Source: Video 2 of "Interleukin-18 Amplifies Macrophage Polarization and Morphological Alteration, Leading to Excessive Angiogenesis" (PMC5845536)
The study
The authors culture a mouse macrophage-like cell line (RAW264.7) with or without cytokines (IL-10, IL-18 or both), then place the cells with a mouse endothelial cell line (b.End5) on Matrigel, a gel used for tube formation assays, and study how the macrophages affect the endothelial cells.

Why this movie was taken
It is the condition with macrophages not treated with cytokine, labelled "Mφ (-)" in the frames; companion movies show macrophages pre-treated with IL-10, IL-18 or both. Endothelial cells (6.0 × 10^5) carry the dye PKH67 (green) and macrophages (1.5 × 10^5) the dye PKH26 (red); both dyes mark cell identity, not activity. Grey cell outlines are also visible; the paper does not say what this channel is, probably transmitted light. Single panel, live cells at 37°C and 5% CO2, fluorescence microscope, original magnification 200×, z-stacks every 10 min over 16 h (clock printed). Scale bar probably 50 µm, as given for the matching still images.

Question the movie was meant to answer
How do untreated macrophages and endothelial cells move, contact each other and arrange themselves on Matrigel over 16 h?

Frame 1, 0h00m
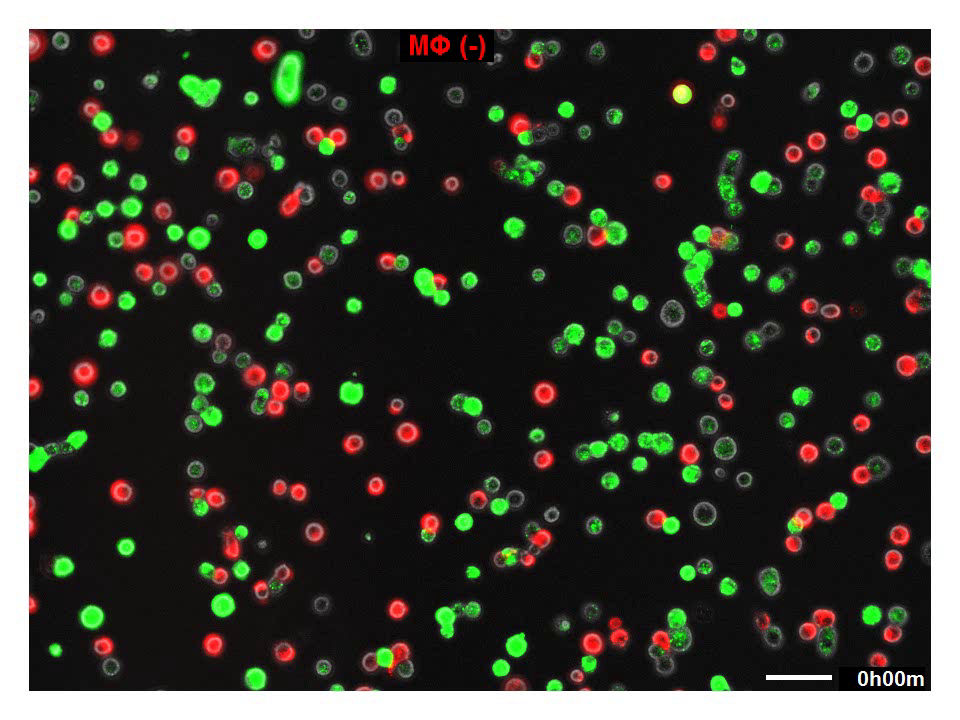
Two cell types have just been put together on Matrigel, and neither has organised yet. The b.End5 endothelial cells carry PKH67 and the RAW264.7 macrophages carry PKH26. In other tube formation assays, endothelial cells bind laminin and collagen IV in this basement-membrane gel through integrins, spread, pull on the gel and on each other, and join into cords within hours. Macrophages can support this with secreted factors or by bridging cells, or hinder it by competing for contacts or engulfing cells. This movie shows what macrophages without cytokine pre-treatment do, as the reference for the IL-10 and IL-18 conditions.

At 0h00m nearly all cells of both types are round and scattered, with no network, as expected of suspended cells that have settled but barely adhered. Pairs and short chains, some mixing both types, probably reflect chance settling or incomplete dissociation; a few elongated PKH67 bodies are probably clumps or cells already spreading. PKH67 fills some endothelial cells but is faint and punctate in others, probably from uneven uptake and internalised membrane, so weakly labelled outlines cannot all be assigned a type. One round body carries both dyes: overlapping cells, dye transfer or engulfment could each explain it.

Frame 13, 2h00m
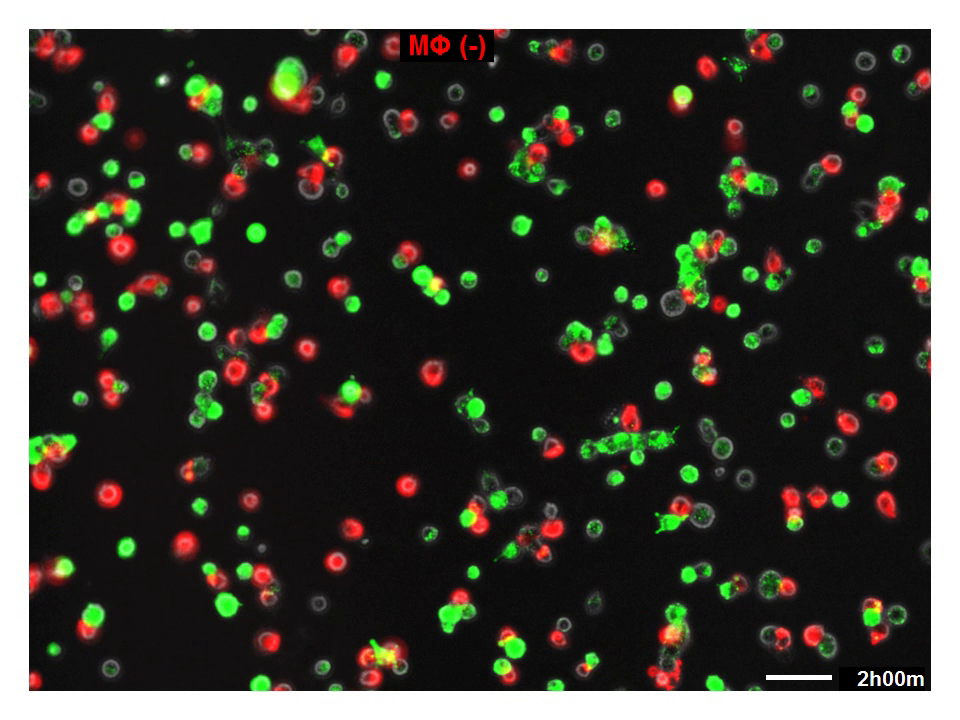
The macrophages are doing most of the moving, while most endothelial cells stay near where they settled. Over two hours PKH26 bodies shift by a median of about 3 µm every ten minutes, against about 1 µm for PKH67 bodies; several become elongated or pointed, and many end up against PKH67 cells, so mixed clusters replace much of the even scatter. This fits amoeboid crawling, with low adhesion letting RAW264.7 cells search the gel surface; whether they follow chemokines or stick after chance encounters cannot be told here.

Endothelial cells begin to respond late: from about 1h20m a few put out short spiky protrusions, and one PKH67 chain in the right half sharpens into a more continuous strand with protrusions at its end, probably early integrin-based spreading. In the upper left, a spread cell with punctate PKH67 and the PKH67 cluster above it join through a thin process by about 1h40m. Another chain compacts around a macrophage, and the large elongated PKH67 body near the top shortens as macrophages gather at one end, perhaps through cell pulling or rearrangement of a clump. Dual-dye spots multiply at contacts, which overlap alone could explain; uptake or membrane transfer remains unproven. Apart from that single link, no network exists yet.

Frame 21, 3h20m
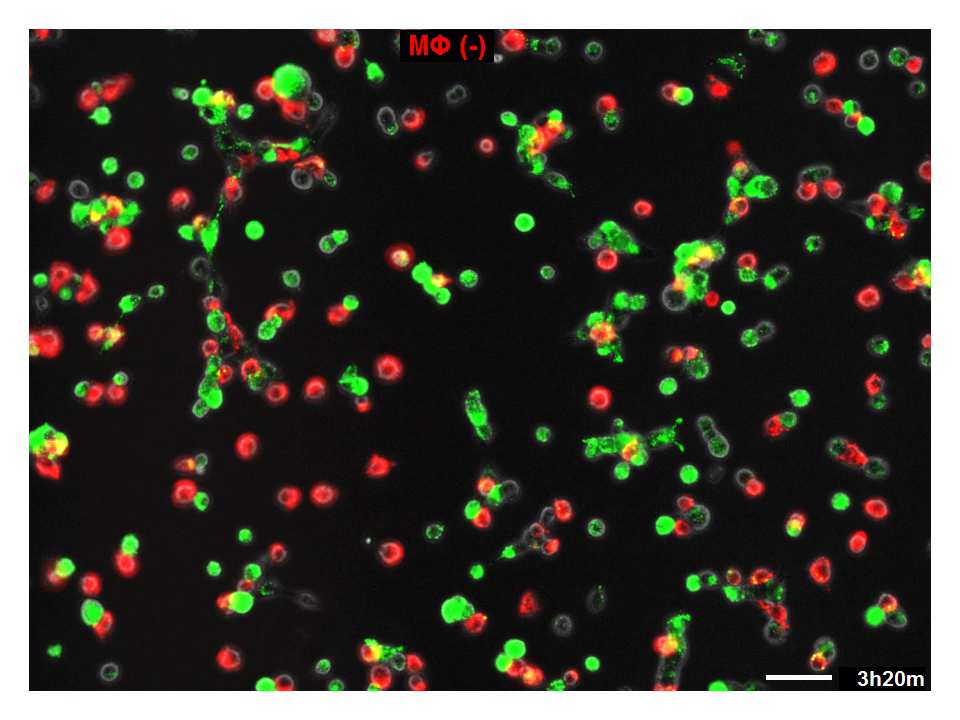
The first multicellular cord is now assembling, and it contains both cell types. In the upper left, weakly labelled cells with punctate PKH67 spread between clusters. From about 2h30m a brightly labelled endothelial cell below them extends a thin process toward the next group, and by 3h10m a thin, broken line of cells and processes links groups that were separate at 2h00m. Macrophages already near this path pack in, and by 3h10m some are drawn out along it, so here endothelial spreading seems to come first and macrophage alignment follows. They probably use the strand as an adhesive track, though they could also help pull it together.

The change is local. Several other mixed clusters tighten or sprout protrusions, and the PKH67 strand in the right half keeps a macrophage lodged against its middle and grows branched protrusions at one end. Many endothelial cells stay round, and isolated macrophages keep wandering. Proximity to neighbours probably favours early linking, since cells can pull on shared gel. The round body that carried both dyes at the start is mainly PKH67 by 3h10m to 3h20m with a macrophage beside it, which favours overlap over engulfment or dye transfer there.

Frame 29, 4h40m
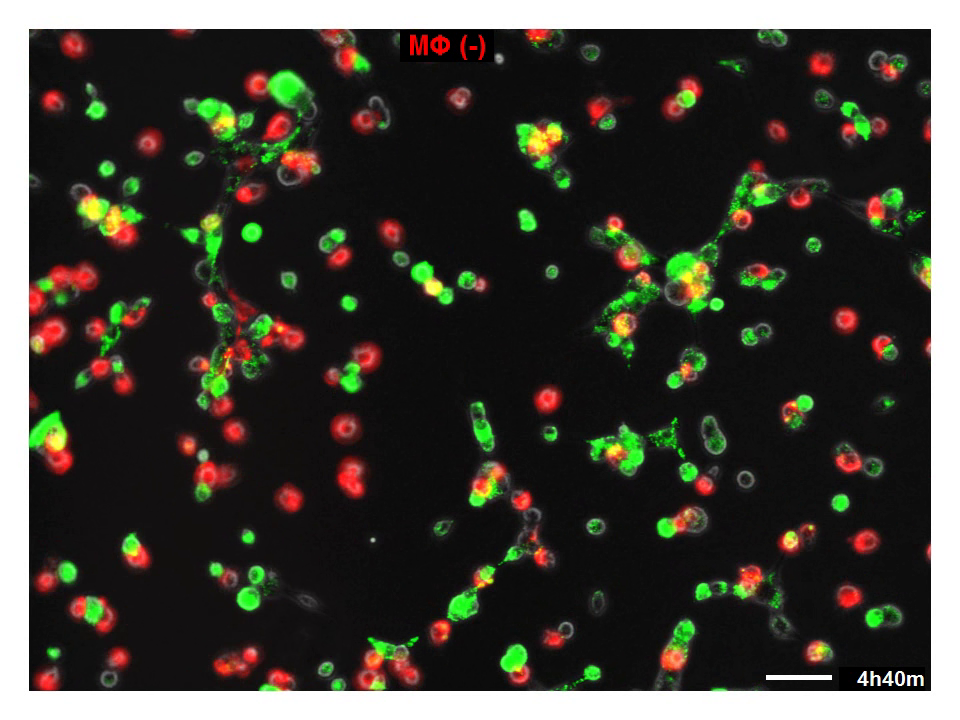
Endothelial spreading and pulling now join separate mixed clusters into a second, branched network. On the upper right, two neighbouring clusters are bridged by a PKH67 strand by about 4h00m, and it persists. By 4h40m thin processes run on to a cluster further right, while two clusters on the other side are drawn out toward the same hub. Probably, endothelial processes attach and then contract, straining the shared gel and guiding more cells along it. Lower down, endothelial cells and macrophages line up into a broken chain by 4h40m. The PKH67 strand with a macrophage at its middle instead compacts around that macrophage, so contraction does not always produce links.

Macrophages join in two ways. Within the first cord's lower end some stretch between endothelial cells, whereas others make brief contacts and leave. Beside that cord, a dual-dye signal disappears within ten minutes, leaving a PKH67 cell behind, which favours overlap over engulfment there. Many macrophages remain outside the cords, so contact alone does not secure incorporation.

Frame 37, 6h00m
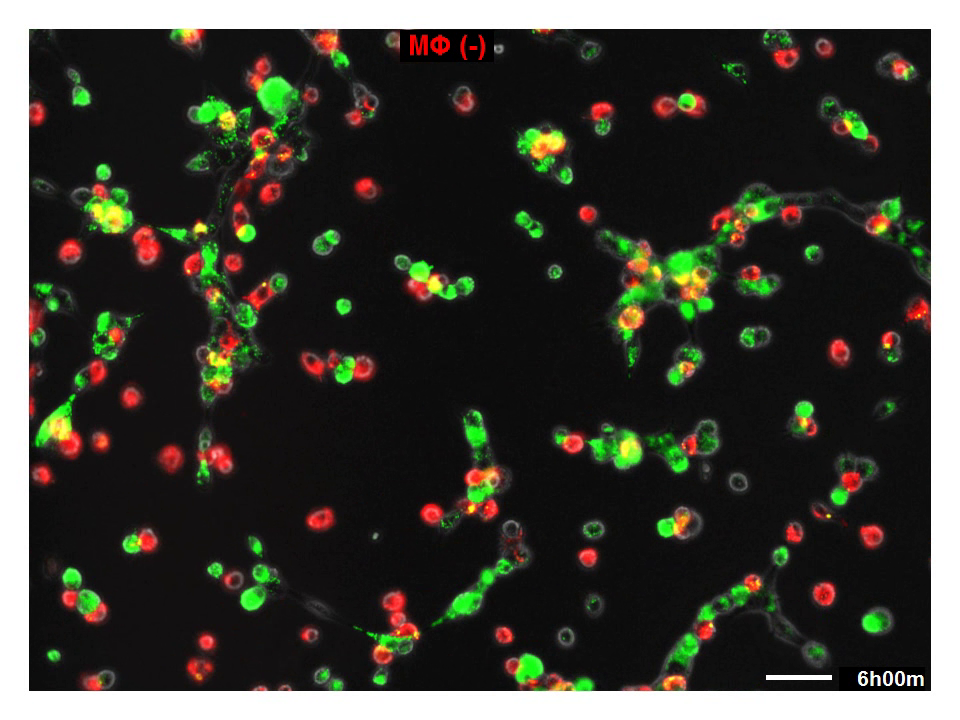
Endothelial cells are turning loose chains into continuous cords, mostly by reaching out thin processes and then drawing tight. From about 4h50m the bright PKH67 cell in the upper-left cord bridges sideways toward a mixed cluster. Below that cord, endothelial cells among macrophages stretch along its axis, and by 5h50m a fine process nearly closes the gap. At the bottom, a faintly labelled, elongated cell, probably endothelial, links a PKH67 cluster to a spread cell from about 5h10m, and the line then continues into the neighbouring chain. The upper-right hub compacts while its long arm becomes smooth-edged, and the lower-right chain becomes a branched cord. Probably actomyosin tension, passed through cell junctions and gel, straightens these paths.

Macrophages behave less permanently: those stretched within the upper-left cord at 4h50m are mostly compact by 5h10m, though one later spans from the cord to a nearby endothelial cell. Some new links contain no obvious macrophage, so bridging by macrophages is not required everywhere. Many stay solitary.

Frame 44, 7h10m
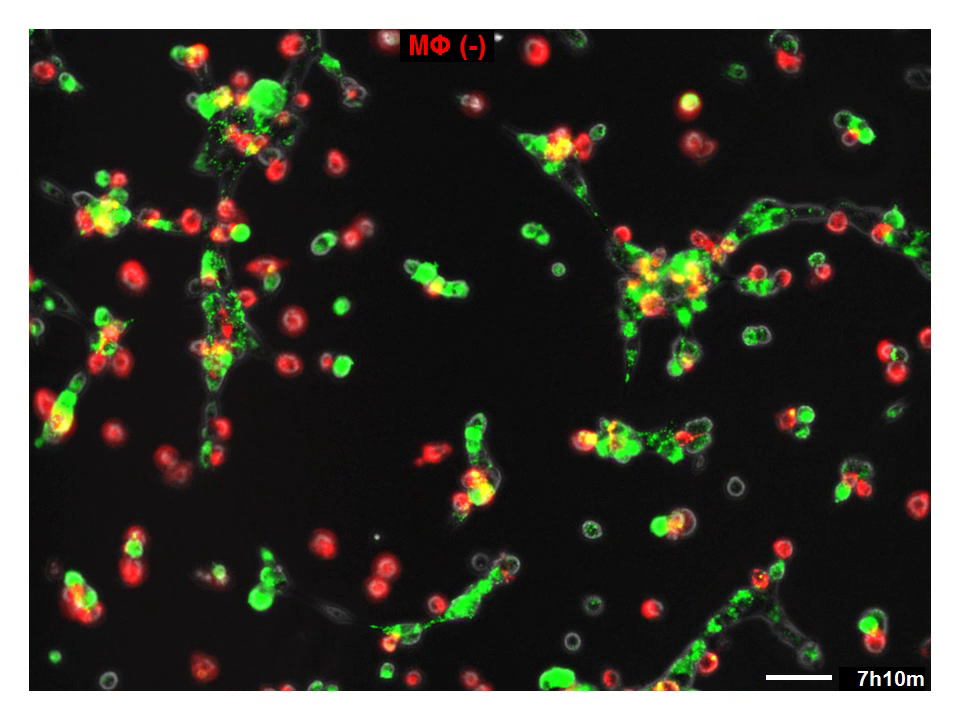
Endothelial cells keep extending the network by sending processes across gaps, and one compact mixed cluster shows the sequence clearly. This cluster, above the upper-right hub, is still rounded at 6h20m. By 6h40m its PKH67 cells have spread into points, and from 6h50m a fine process runs toward the hub, almost or just reaching it by 7h10m. Compact clusters can therefore still sprout; the hub probably offers a pulling neighbour through strained gel.

In the upper-left cord, the bright cell body in the sideways PKH67 bridge moves out toward its mixed cluster, and by 7h10m macrophages sit along it, again following an endothelial process. The bottom chain and lower-right cord become smoother as their cells merge into continuous strands, probably through stronger junctions and tension.

Macrophage contacts keep turning over: several leave the bottom junction, yet its thin endothelial link persists, so those cells were not holding it together. The round PKH67 cell near the top that shared both dyes at the start shows mainly PKH67 at 6h00m, flanked by macrophages, and both dyes again at 7h10m. A signal that goes and comes back as macrophages shift fits overlap better than engulfment.

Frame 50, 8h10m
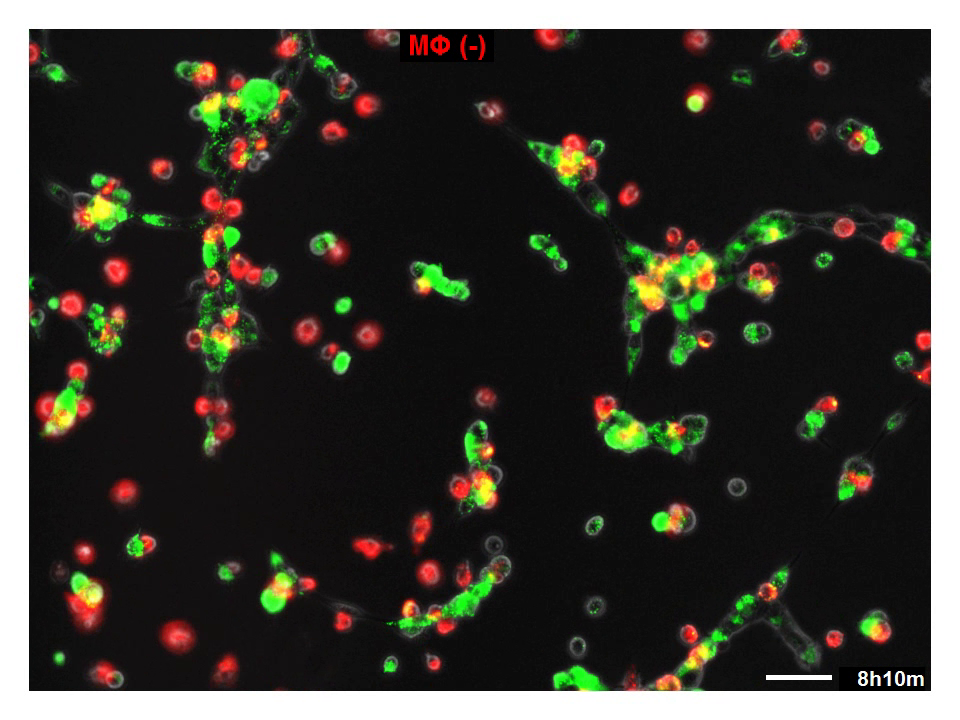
Endothelial cells are now consolidating the links they started earlier. The fine process from the compact cluster above the upper-right hub joins it by about 7h40m, then fills out into a cord as PKH67 cell bodies stretch along it. A thin process probably makes first contact, and cells then advance along it while tension aligns them.

The network is also spreading on the right. By 8h10m the lower-right cord's tip has sharpened, and faint processes line up from it toward a mixed cluster and on to a slender endothelial cell, probably along strained gel.

Macrophages remain transient partners: those along the sideways bridge in the upper left leave, while its thin PKH67 strand persists. Several stay around that cord's dangling lower end, yet it does not lengthen, so their presence alone does not drive outgrowth. At the bottom-left junction, a macrophage arrives around 7h50m and dual-dye signal appears at once, which favours overlap over slow dye transfer there.

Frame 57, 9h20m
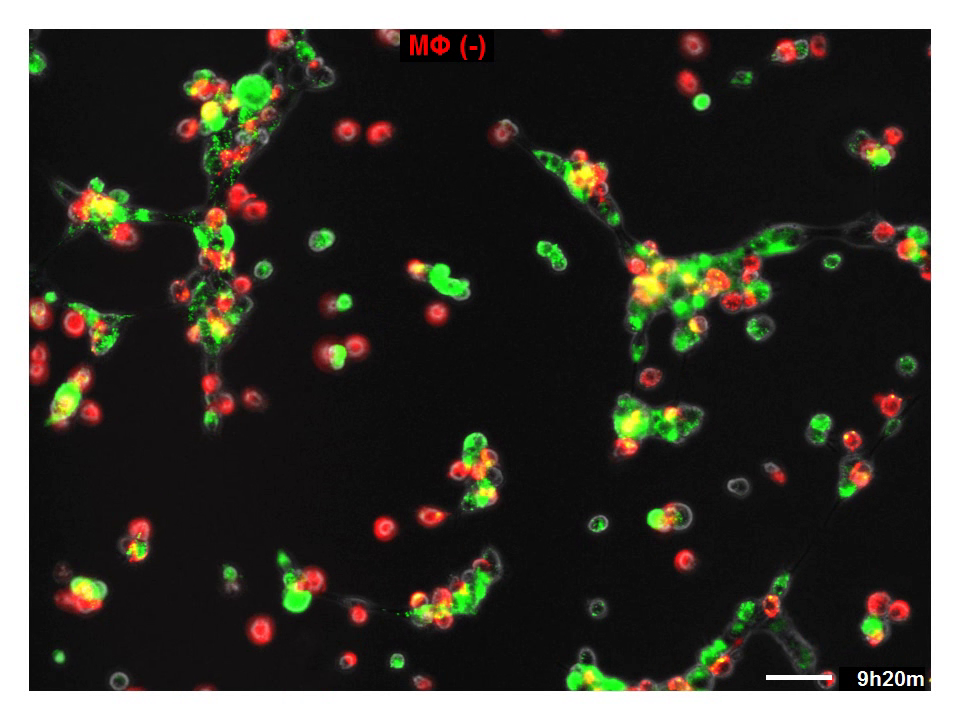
Endothelial cells are closing gaps between existing cords, and compact clusters continue to sprout. The small mixed cluster left of the upper-left cord becomes pointed and from about 9h00m sends a fine process toward it, without clearly touching by 9h20m. A macrophage leaves this cluster about 8h30m and crosses the same gap to the cord by 9h00m, so here a macrophage passes first; whether it marks the path or only shares it cannot be told. The cluster above the long right arm also sends a fine process down toward that arm from about 8h40m.

The upper-right hub absorbs the neighbouring cluster beneath its long arm, and thin strands now run from its lower side to the cluster below. The gap between them has narrowed from about 64 µm at 7h10m to 42 µm, consistent with tension through those strands or the gel. On the right, a thin, nearly continuous line runs from the lower-right cord to the mixed cluster and slender endothelial cell, supporting the earlier alignment as a developing link.

Macrophages gather along the bottom chain as it shortens and thickens, while others surround the upper-left cord's static lower end. Near the top, a round dual-dye cell becomes PKH67-only by 9h10m as a macrophage separates, favouring overlap. Macrophages also converge on a central PKH67 cell, where a dual signal at 9h00m largely clears by 9h20m.

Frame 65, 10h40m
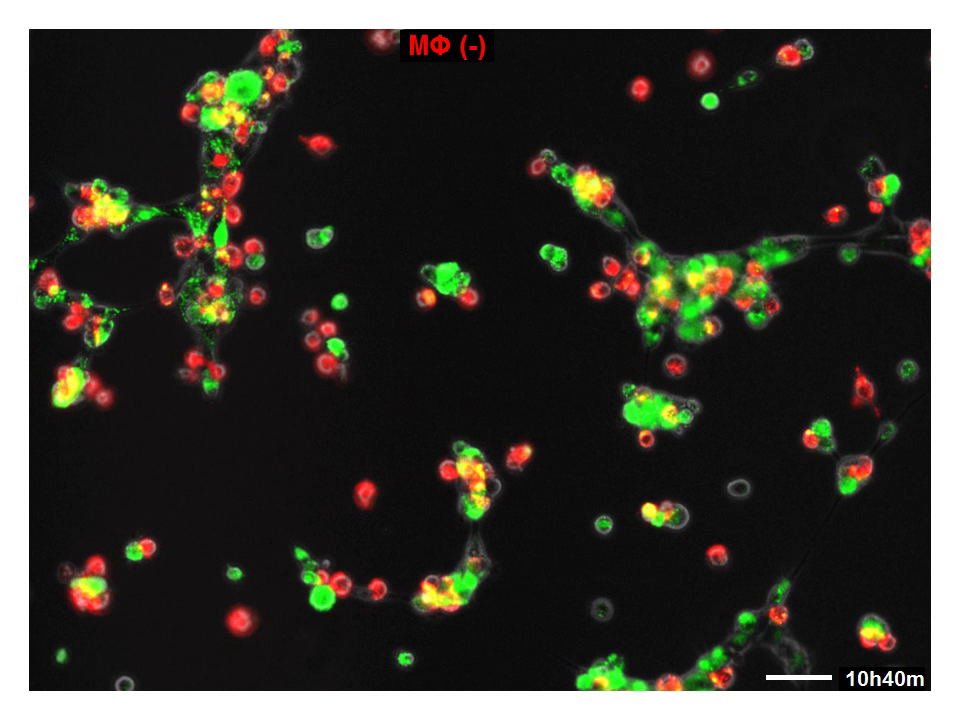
Endothelial cells are still adding links, and thin strands are thickening into short bridges. The mixed cluster above the bottom chain and the chain's pointed end meet through a fine strand by about 9h40m, which shortens and widens into a slender cell by 10h30m. The process from the cluster above the long right arm reaches a peak drawn up from that arm by about 9h30m, then broadens as the cluster comes closer. A small PKH67 pair farther down gains a short link to its neighbour. On the far left, a strand from the small mixed cluster reaches the upper-left cord by about 10h10m, so thin PKH67 strands now enclose a loop beside it. The same order, thin contact and then shortening, suggests that tension builds once both ends hold.

The hub's lower arm shortens and the cluster below it rounds up, but a thin strand still joins them and the gap falls from about 42 to 32 µm, so this link stays slim rather than failing. The upper-left cord's dangling end retracts, despite macrophages around it. Probably the same contractility straightens anchored cords and withdraws poorly anchored ones.

Macrophages keep wandering, a few becoming elongated. In the lower left, a dual-dye pair resolves into adjacent PKH67 and PKH26 cells, again favouring overlap.

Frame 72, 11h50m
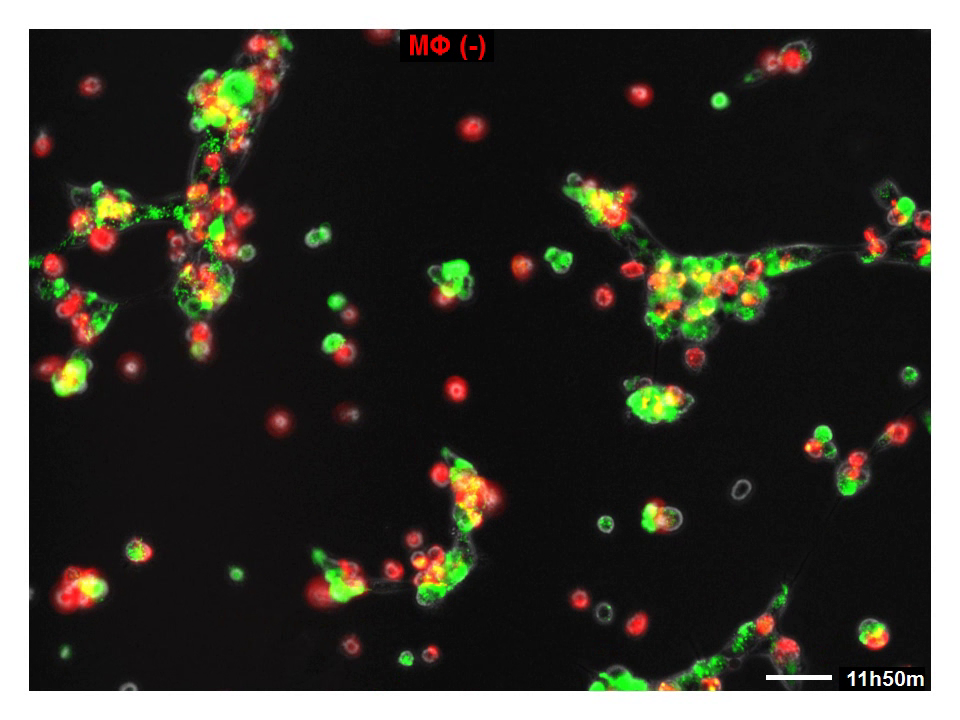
Contraction now outweighs new linking: endothelial cells hold their main cords but draw them shorter and pack the nodes tighter. The upper-right hub loses its smooth outline as its cells bunch into a lumpy mass, while its upper-left arm shortens and its right arm thins but stays connected. The cluster above that arm moves down toward it, probably pulled in along their link. Below the hub, the rounded cluster moves up behind the shortening lower arm with a thin strand still joining them, as a tethered body would. In the bottom chain, the neck to the upper cluster shortens and the round PKH67 cell at the free end merges into its group by 10h50m, while the upper-left cord's dangling end retracts further.

The thin line beyond the lower-right cord still reaches the mixed cluster at 11h50m. A small, irregular PKH67 body crosses it between 10h50m and 11h40m, travelling tens of micrometres every ten minutes from one side to the other, much faster than endothelial cells move here. It is probably a loose cell or fragment drifting over the gel, not a cell using the line as a track.

Macrophages crowd along the upper-left cord and the bottom chain's middle cluster, but others leave a central PKH67 cell. A dual-dye signal there at 11h20m resolves into neighbouring cells ten minutes later, again favouring overlap. Isolated compact clusters remain unlinked.

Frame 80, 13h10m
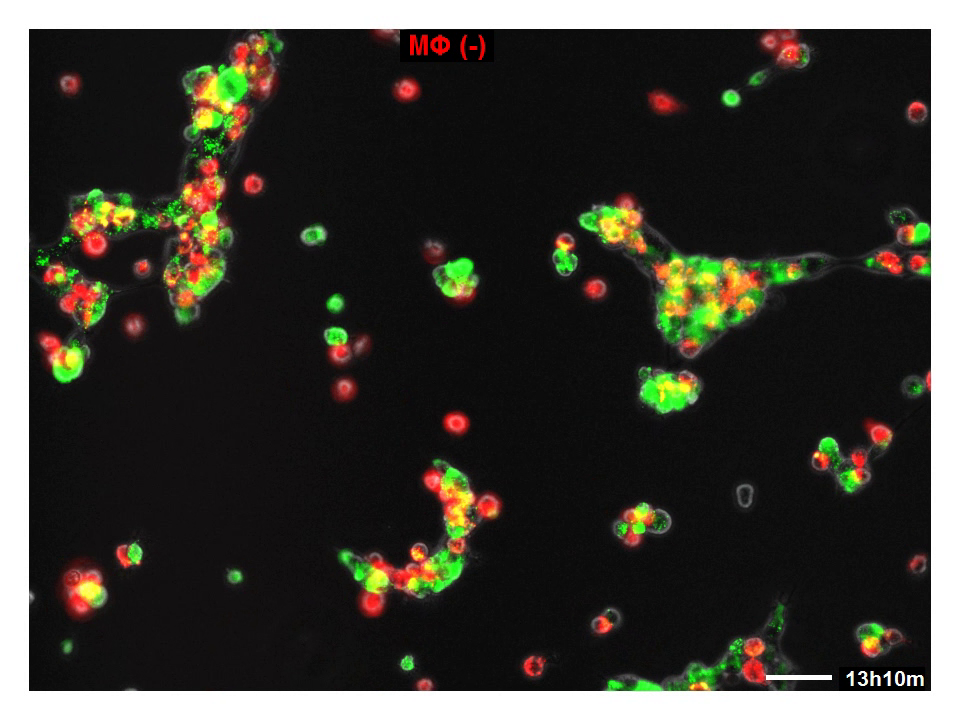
Endothelial cells continue to contract their existing structures, but the cells in the upper-right hub now also knit together. By about 12h30m its lumpy mass regains a smooth, tapering outline, so the lumpiness at 11h50m was transient rather than the start of breakdown. Re-spreading and renewed junctions, under tension from the persistent arms, probably flatten the surface cells. The cluster below stays rounded but is drawn in along its thin strand, the gap shrinking from about 31 to 10 µm, while a macrophage settles on the hub's lower tip about 12h20m.

A second thin link fails. The line beyond the lower-right cord parts near its middle about 12h00m, and by 12h30m only short stubs remain at each end, as expected if a strand held taut between two contracting masses gives way.

The bottom chain shortens as its left group draws toward the middle one. Macrophages crowd onto the thin neck between them from 12h20m, but that endothelial link came first, so they probably use it or are swept in rather than create it. The upper-left cord's free end compacts further.

Macrophages can accompany small mergers: one reaches a lone PKH67 cell about 12h50m, and by 13h00m both lie against the neighbouring mixed cluster. It may bridge them by adhesion, but the PKH67 cell was already closing in, so chance convergence remains possible.

